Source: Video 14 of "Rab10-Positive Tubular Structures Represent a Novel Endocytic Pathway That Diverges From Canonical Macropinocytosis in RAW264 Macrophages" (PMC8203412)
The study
The authors film RAW264 mouse macrophages to follow the small GTPase Rab10 during macropinocytosis, the actin-driven uptake of fluid through surface ruffles and cups. In most experiments they use photoactivatable Rac1 (PA-Rac1), which blue light switches on and darkness switches off, to induce ruffles and cups. They call cups that are still open to the outside premacropinosomes.

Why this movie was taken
It is one of a series comparing Rab10 with other membrane-traffic proteins in the same live cell. Three panels show the same field: left, EGFP-Rab8a (green), a Rab protein closely related to Rab10; middle, mCherry-Rab10 (red); right, the merge, where overlap looks yellow. PA-Rac1 on-off cycling was probably used, but the caption does not say so for this movie. No drug treatment is mentioned. Playback is ×80 speed; no clock is printed and the frame interval is not stated. Scale bar 10 µm.

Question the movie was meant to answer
Where in the cell do Rab8a and Rab10 each appear over time, and how do their distributions compare?

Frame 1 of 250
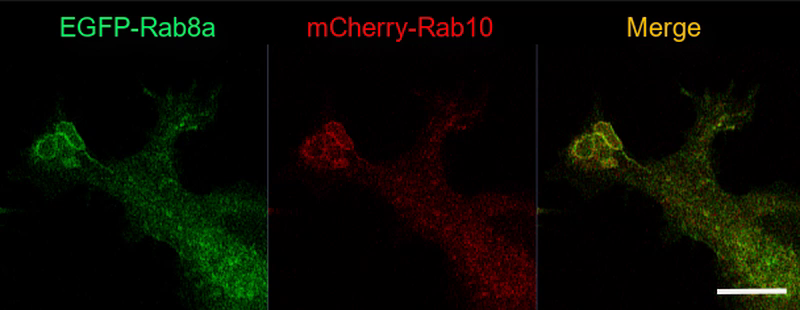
This RAW264 macrophage drinks fluid by macropinocytosis: Rac1-driven actin pushes the plasma membrane into ruffles that curl into cups, which can seal as macropinosomes or reopen. Rab8a and Rab10 are closely related GTPases. In their GTP-bound state they sit on membranes and recruit effectors; in their GDP-bound state, GDI holds them soluble in the cytosol. Each tag therefore reports a membrane-bound pool against a cytosolic background, although overexpression may raise that background. The movie asks whether the two Rabs join and leave the same cups together. If light-controlled Rac1 was used here, its on or off state cannot be read from this frame.

The cell already has both Rabs on membrane. At the end of one arm, a cluster of compartments carries Rab8a and Rab10 on their rims: a round one about 3.5 µm across lies beside an elongated one about 5 µm long, and the two Rabs largely overlap in the merge. Their size fits macropinocytic cups or macropinosomes, but one optical section cannot show whether they are open. A thin line positive for both Rabs runs from the cluster toward the cell body, either a membrane tubule or the arm's edge. The second arm ends in a ragged, probably ruffling tip with weaker patches of both Rabs, while the cell body shows mostly diffuse, grainy signal. Rab8a outlines the rims more crisply, perhaps partly because the Rab10 signal is noisier.

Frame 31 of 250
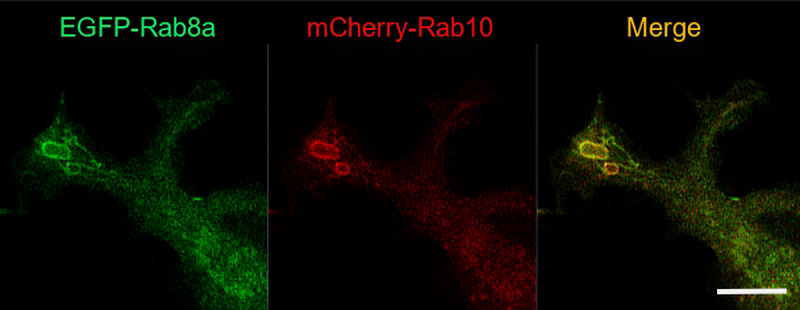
The clustered compartments first join, then collapse, while both Rabs stay on them. The round left compartment and a smaller ring of about 2 µm, tucked between it and the elongated one, begin with separate walls. The wall between them then fades and one angular outline encloses both, as expected if they fused, although a shift of the section could look alike. The elongated compartment shortens, crumples and leaves a wavy strand, while the joined one becomes a compact oval about 4 µm long, still strongly positive for both Rabs. The elongated one may have collapsed or tubulated; without a fluid marker, closure cannot be judged.

The thin line beside the cluster carries both Rabs for most of this time and becomes wavy and detached, favouring a tubule over the arm's edge. At the end, two strands run toward the cell body: one is clear in Rab8a with weaker Rab10, the other carries some of each. By contrast, a small compartment below the oval, where a Rab10 ring sharpened early, is Rab10-rich. Shared recruitment is therefore not identical recruitment, perhaps reflecting different GEFs, GAPs or effectors.

The second arm's tip loses its ragged Rab-positive patches, suggesting weaker ruffling, but Rac1 state remains unknown.

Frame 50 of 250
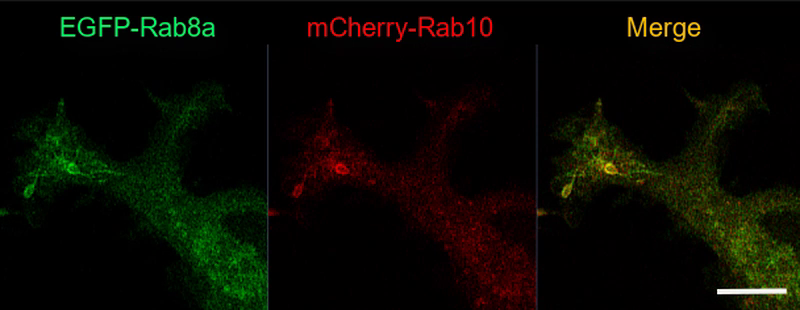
The large oval compartment is dismantled while a new one forms, so both Rabs shift between membranes within the same arm. The oval shrinks at once, crumples into a star-shaped patch with short Rab8a-positive projections, then disappears, and both Rabs go with it. The smaller neighbour stays sharp, which argues against a general focus shift. Collapse of an open cup, or breakdown of a sealed compartment into tubules, could both explain this.

At the arm's outer margin, a new elongated compartment about 2 µm long appears with a thin tail reaching back into the arm. Its Rab8a outline is recognisable slightly before its Rab10 outline, and Rab8a's share of the coat then falls as Rab10 builds up on body and tail. Rab8a may arrive first, but the weaker, noisier Rab10 signal could contribute to that lag.

The persistent small compartment first becomes even more Rab10-rich, then gains relative Rab8a signal as it contracts, although Rab10 still dominates it. The Rab8a-rich strands toward the cell body remain, though fainter.

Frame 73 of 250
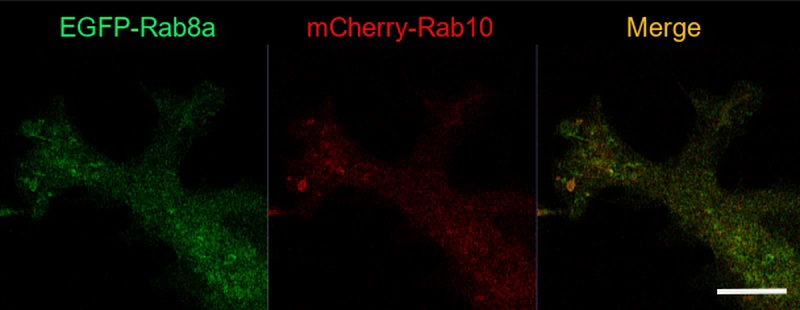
The two remaining compartments take different courses, and Rab8a and Rab10 separate again. The inner one, persistent until now, collapses first: its lumen closes straight away, leaving a short double-positive streak that fades to a faint Rab10-weighted remnant. Flattening of an unsealed cup or shrinkage of a sealed vesicle into a tubule would both look like this. Its neighbour stays sharp, so a general focus shift is unlikely.

The outer compartment loses most of its tail and rounds into a ring about 1.5 µm across. Rab10 strengthens and then holds on its rim while Rab8a weakens, so the coat's Rab8a-to-Rab10 ratio roughly halves. The same ratio in the cell body stays steady, so faster EGFP bleaching does not explain this. Because this membrane showed Rab8a slightly earlier, Rab8a may both arrive and leave first.

Near the arm's outer margin, a thin strand about 4 µm long becomes clear in Rab8a with little matching Rab10. Late in the interval, a faint Rab8a outline about 3 µm across takes shape at its outer end, with a small Rab10-rich spot at one corner. It is probably a new ruffle or cup. The strands toward the cell body fade.

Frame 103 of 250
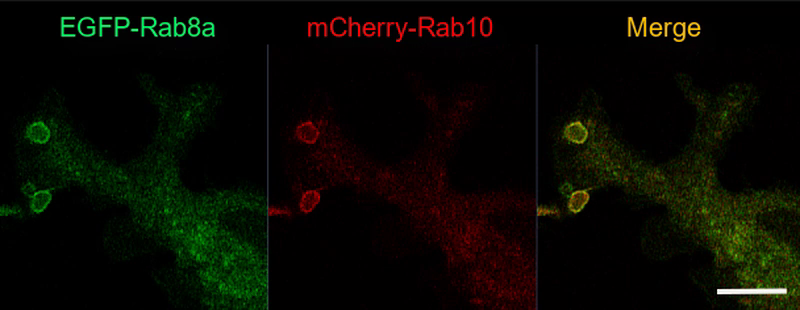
The arm tip builds two new compartments while the old Rab10-dominated ring is lost, and both Rabs gather on the new rims. The ring shrinks to a Rab10-rich spot, then fades. Meanwhile two outlines, one at the upper margin and one at the lower, become clear in Rab8a while Rab10 there is still faint or diffuse, apart from a Rab10-rich spot at the corner of the upper one. Rab10 then sharpens into rings and keeps brightening, until the roughly 3 µm compartments carry strong coats of both Rabs.

Rab8a's share of the coat falls steadily on both rings, to about half to two thirds of its starting value. This repeats the earlier lag, so Rab8a probably does load first and Rab10 catches up as the rim matures. Noisier Rab10 could exaggerate the delay in seeing a rim, but would not by itself produce this continuing shift.

The upper compartment rounds and enlarges as its coat strengthens, consistent with a maturing cup or macropinosome; closure remains unknown. Beside the lower one, a small Rab8a-rich loop with little Rab10 now sits near the lost ring's position, either new membrane or its remnant. From the lower compartment a thin Rab8a-positive strand, probably a tubule, starts along the arm's edge toward the cell body.

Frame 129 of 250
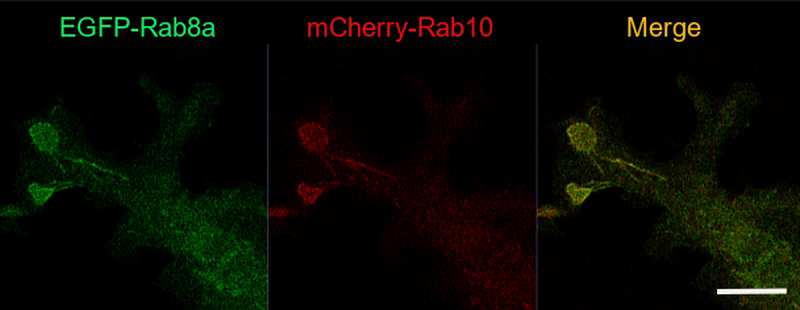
The arm now grows long tubules, and they differ in how much Rab10 they carry. A short stem positive for both Rabs first projects from the upper compartment and then shortens. Later, thin lines appear between that compartment and the cell body and become nearly straight, branching strands up to about 9 µm long. Rab10 is clear on them as soon as Rab8a, in about the same proportion as on the compartment's rim. By contrast, a second tubule, visibly joined to the lower compartment, lengthens along the arm's edge with strong Rab8a and weaker Rab10. Thin shape alone therefore does not decide which Rab is present.

The straight course suggests pulling along microtubules, which are not labelled here; in another cell of this study, Rab10 tubules leave similar compartments along tubulin-marked tracks. The tubules probably draw membrane from the compartments, although the long straight ones are not seen joined to the rim throughout.

Even so, the upper compartment enlarges from about 3 to 4 µm, so any membrane leaving is replaced or the cup is still spreading. Signal across its interior probably means the section grazes its membrane.

The small Rab8a-rich loop gains Rab10, favouring new membrane with Rab8a leading. It then loses its separate outline as the lower compartment becomes a triangle with two tails, by fusion or collapse.

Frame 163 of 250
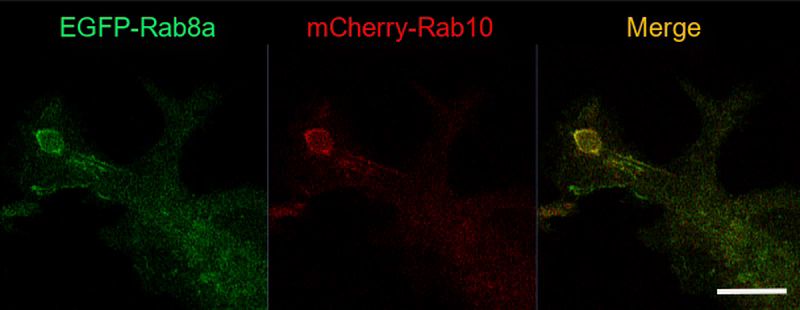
The lower compartment is consumed while its tail persists, and the two Rabs part on that remaining membrane. The triangle first holds its shape as its tail extends along the arm's edge to about 11 µm, carrying both Rabs. The body then shrinks quickly and loses Rab10 faster than Rab8a, leaving only a Rab8a-positive scrap at the tip. On the tail, Rab10 drops to about half at the same time and keeps fading, while Rab8a holds its strength until the line begins to break up. Resolution into a tubule that sheds Rab10 fits best, although part of the line could be the arm's plasma membrane. Rab10 stays strong on the upper compartment, so bleaching is unlikely. The old ring lost Rab8a first while still hollow, so there is no fixed order of departure.

The upper compartment shrinks only slightly, from just over 4 to just under 4 µm, turns angular, and keeps both Rabs on its rim. The straight tubules beside it fade, and new strands appear late, some carrying clear Rab10 and some mostly Rab8a. At the cell body's margin, a small, mainly Rab8a-positive structure comes and goes, so Rab8a also works on membrane away from the cups.

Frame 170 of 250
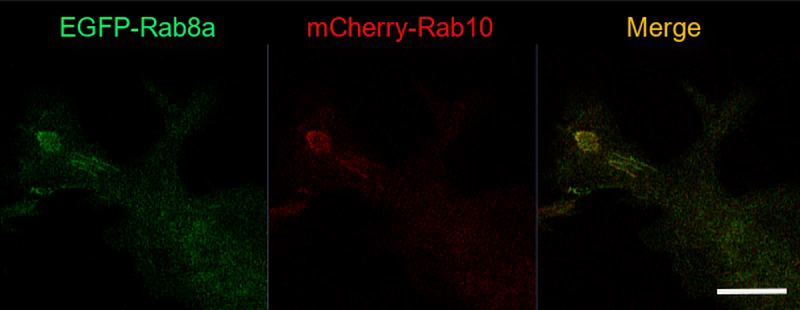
The upper compartment becomes smaller and loses its crisp rim, while the straight tubules beside it persist. It goes from nearly 4 µm across to a little over 3 µm, with signal spread over its interior. It may be shrinking as membrane drains away, or the section may now cut nearer its top or bottom. The second possibility is real, because both signals dim by about a third across the cell body at the same time, so focus or illumination has changed. Both Rabs remain on the compartment in unchanged proportion, so neither is leaving it selectively.

Several nearly parallel tubules, about 4–7 µm long, still run toward the cell body, and they differ in their Rabs. Rab10 is clear on two of them midway; by the end one is Rab10-rich while its neighbour keeps Rab8a as its Rab10 fades. Rab10 can therefore hold on thin membrane. The tubules may be draining the compartment, though no continuous connection is visible.

Along the arm's lower edge, the Rab8a-positive line keeps breaking up, leaving a short piece near the tip with little Rab10.

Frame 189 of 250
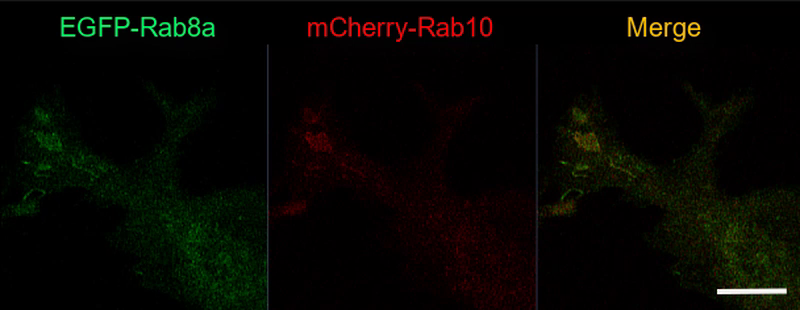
The arm tip starts new Rab-positive membrane while its tubules come apart. Along the lower margin, where the old line broke up, short strands and flattened loops up to about 3 µm long appear within a few frames, marked by Rab8a with little Rab10. They may be small ruffles or cups forming, or remodelled tubule remnants. Beyond the upper compartment, a roughly 2 µm patch emerges first in Rab8a, and Rab10 becomes distinct there by the end. This again fits Rab8a loading first, although noisier Rab10 could still exaggerate the delay.

The upper compartment keeps both Rabs and stays near 3 µm, so its shrinkage has stalled. Its rim briefly looks clearer as the body elongates, then becomes ragged, suggesting continued crumpling.

The straight parallel tubules shorten into a few wavy pieces, leaving one main Rab8a-positive strand with weak Rab10, probably through lost tension or fragmentation. Both signals flicker across the cell body, so the earlier dimming was probably not Rab loss.

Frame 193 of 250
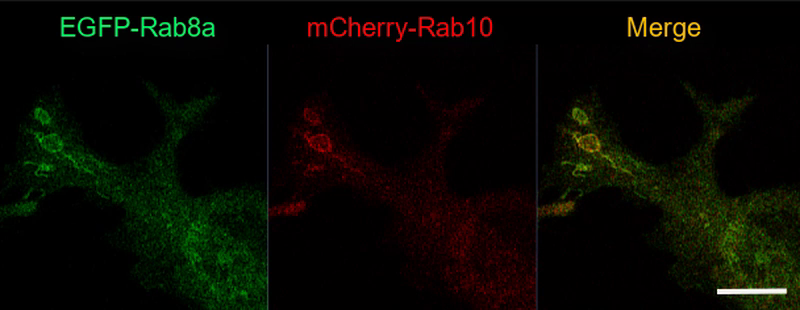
The upper compartment is still an intact, hollow structure, and a tubule now appears to leave it. Its ragged, filled outline gives way, from one recorded image to the next, to a rounded ring with Rab8a and Rab10 both on the rim, while its size stays at about 3 µm. Both signals brighten by about half across the cell body in the same step, so restored focus or illumination probably explains much of this, and my earlier reading of continued crumpling is weakened.

The patch beyond it also resolves into a ring about 2 µm long carrying both Rabs, which fits a new cup or macropinosome.

From the upper ring's inner side, a wavy strand about 6 µm long runs toward the cell body with both Rabs on it, though with a higher share of Rab8a than the rim. It now seems to meet the rim, good support for the idea that these tubules draw membrane from the compartments, although one section cannot prove continuity.

At the arm's lower margin, a Rab8a loop opens into short pieces with little Rab10 despite the general brightening, so that membrane is truly Rab8a-weighted. The flattened scrap between it and the upper ring, by contrast, has gained clear Rab10.

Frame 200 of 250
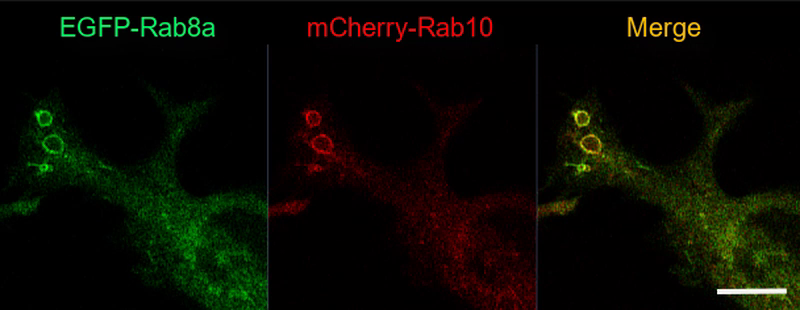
Both main compartments now read as smooth, hollow rings with Rab8a and Rab10 on continuous rims, the upper one about 3 µm across and the outer one a little over 2 µm and rounder. A sharper, Rab-poor zone, probably the nucleus, opens in the cell body at the same time, so the section probably moved to a different height. The rings may therefore be cut nearer their middle rather than having rounded up, and the earlier crumpling of the upper one was probably a grazing section.

The older upper ring is Rab10-weighted and the younger outer ring relatively richer in Rab8a, whose share there is already falling. This fits Rab8a leading and Rab10's share growing with age.

The long wavy strand at first still leaves the upper ring's inner side with both Rabs on it, then shortens to a Rab10-positive stub at the rim and a separate Rab8a-positive piece farther along. It may have broken or retracted, but a focus shift would also hide part of it.

Above the lower margin, the flattened scraps give way to a ring about 1 µm across with a thin tail. Its Rab8a appeared first, and Rab10 on the ring is now clear, while the tail remains mainly Rab8a-positive.

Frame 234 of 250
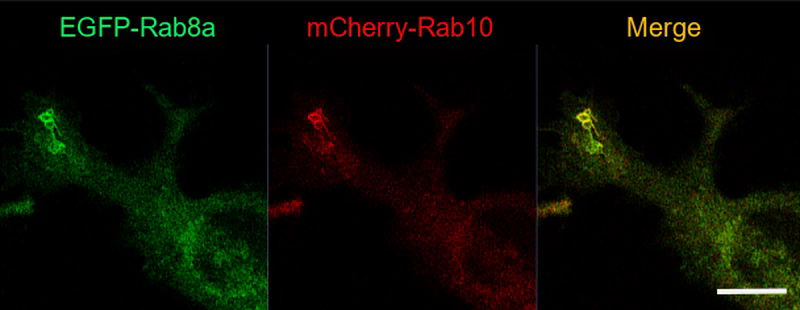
The arm tip first adds new compartments, then rapidly dismantles its oldest one. Beyond the outer ring, one and then a second ring of about 1 µm appear, forming a touching chain with both Rabs on the rims. These may be new cups or macropinosomes, or lobes of one folded membrane; no fusion is visible. The older ring meanwhile stays smooth at about 3 µm, with a short tubule at times reaching from it toward the cell body. It then shrinks in a few steps to a crumpled remnant of about 2 µm. As it shrinks, a thin bridge positive for both Rabs joins it to the outer ring of the chain, and a second strand appears beside it. Membrane may be leaving through these links, although sealed and unsealed cups could both collapse this way.

Rab8a's share rises only once the old ring begins to shrink: Rab10 becomes patchy and weak on the remnant and bridge while Rab8a persists. Rab10 stays bright on the chain and the cell body signal is steady, which argues against bleaching or a general focus shift. Rab10 therefore builds up on a rim while it is hollow, but leaves this one first as it collapses.

The small ring near the lower margin loses its tail, flattens and vanishes, having carried clear coats of both Rabs.

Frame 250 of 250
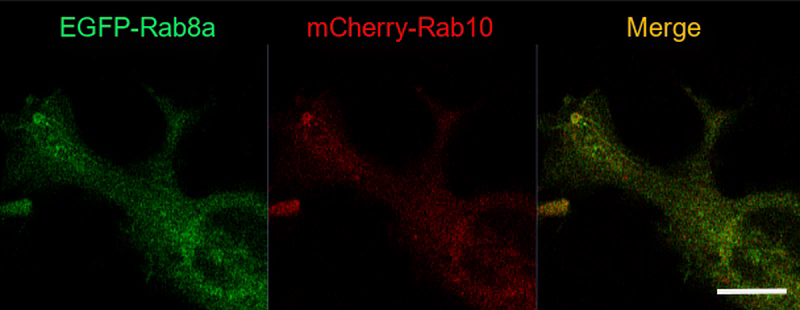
The arm tip dismantles almost all its Rab-positive compartments, leaving one ring. The oldest remnant shrinks to a scrap with short projections, then to a Rab8a-positive spot that fades. Rab10 is nearly gone before that spot disappears, so Rab8a again stays longest on collapsing, probably tubulating membrane. The strand toward the chain, now mainly Rab8a-positive, breaks up with it.

The chain follows: its rims become irregular, then only a small ring with a curved, Rab8a-rich tail is left. The tail finally shrinks to a spot, while the roughly 1.5 µm ring keeps strong coats of both Rabs. Lobes may have fused or tubulated away; closure remains unknown. A focus change could hide some membrane, since fine, Rab8a-positive edge projections become clearer at the arm tip, although the cell body signal stays steady.

Overall, the Rabs largely share rounded rims. Rab8a's share is highest when a rim first appears, falls as Rab10 builds up, and usually rises again as the membrane collapses, while thin tubules range from nearly Rab10-free to fully double-positive.

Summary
In this macrophage, Rab8a and Rab10 move on and off short-lived membranes, mostly at one arm tip, above a diffuse signal in the cell body. These membranes are probably macropinocytic cups or macropinosomes. Times are frame numbers. Each recorded image is shown for about four frames, so the movie holds 67 images, about 10 s apart if playback is 30 frames per second.

At frame 1, a cluster of compartments up to about 5 µm long carries both Rabs; two seem to join, then the cluster collapses. By frame 50 the large oval is gone, and by frame 73 a small Rab10-dominated ring remains. Two new compartments load both Rabs by frame 103. Long, straight tubules appear by frame 129, and by frame 163 the lower compartment has resolved into a long Rab8a-weighted line beside an upper ring of nearly 4 µm. Both signals dim across the cell around frames 166–189 and recover at 193, when a second ring and a wavy tubule become clear. A short chain of rings forms and the oldest ring collapses by frame 234; one ring of about 1.5 µm remains at frame 250. The other arm loses its ragged Rab patches early, so its ruffling probably weakens. No compartment could be shown to seal, and Rac1 state is unknown.

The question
The movie answers this for one cell. Rab8a and Rab10 largely share the rims of rounded compartments (frames 1, 163 and 193), but their proportions change in time. Rab8a's share is highest as rims appear and falls as Rab10 builds up (frames 39–73, 73–103, 181–204), and it usually rises as compartments collapse (frames 144–151 and 223–238). One small ring is an exception: it lost Rab8a while keeping Rab10 (frame 73). Thin membrane is mixed: some strands and links are strongly Rab8a-weighted (frames 61, 151 and 234), whereas straight tubules carry Rab10 in the same proportion as the rims (frames 121–129). The cell-body ratio of the two signals changes little, so bleaching does not explain these shifts. Noisier Rab10, focus changes and overexpression limit the comparison. Open premacropinosomes cannot be distinguished from sealed macropinosomes.

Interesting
1. Rab8a leads and Rab10 catches up on several new rims. Rab8a or its effectors might help recruit Rab10, or separate GEFs might act in sequence; the two Rabs share effectors such as EHBP1 [PMC7442826]. Confidence is moderate, because the shift repeats but comes from one cell with one pair of tags. Swapping the tags, tagging the endogenous proteins and depleting Rab8a would test this.

2. Straight, branching tubules run between the compartments and the cell body, and some compartments shrink as strands persist or appear. The tubules may remove membrane along microtubules; in another cell of this study, Rab10 tubules follow labelled microtubules. I am confident that tubules exist and that a few join a rim, but less so that they drain the compartments. Fast volume imaging with a membrane marker, fluid dextran, and nocodazole or motor inhibition would test this.

3. Rab8a sometimes persists on collapsing membrane and thin remnants after Rab10 is nearly gone. During Salmonella entry, removal of Rab10 promotes membrane scission [PMC8339009], so early Rab10 loss might mark membrane about to be cut. Confidence is low, with few events and no scission marker. Tracking many compartments with dynamin-2, a fluid marker and a pH-sensitive surface probe would link Rab10 loss to fate.

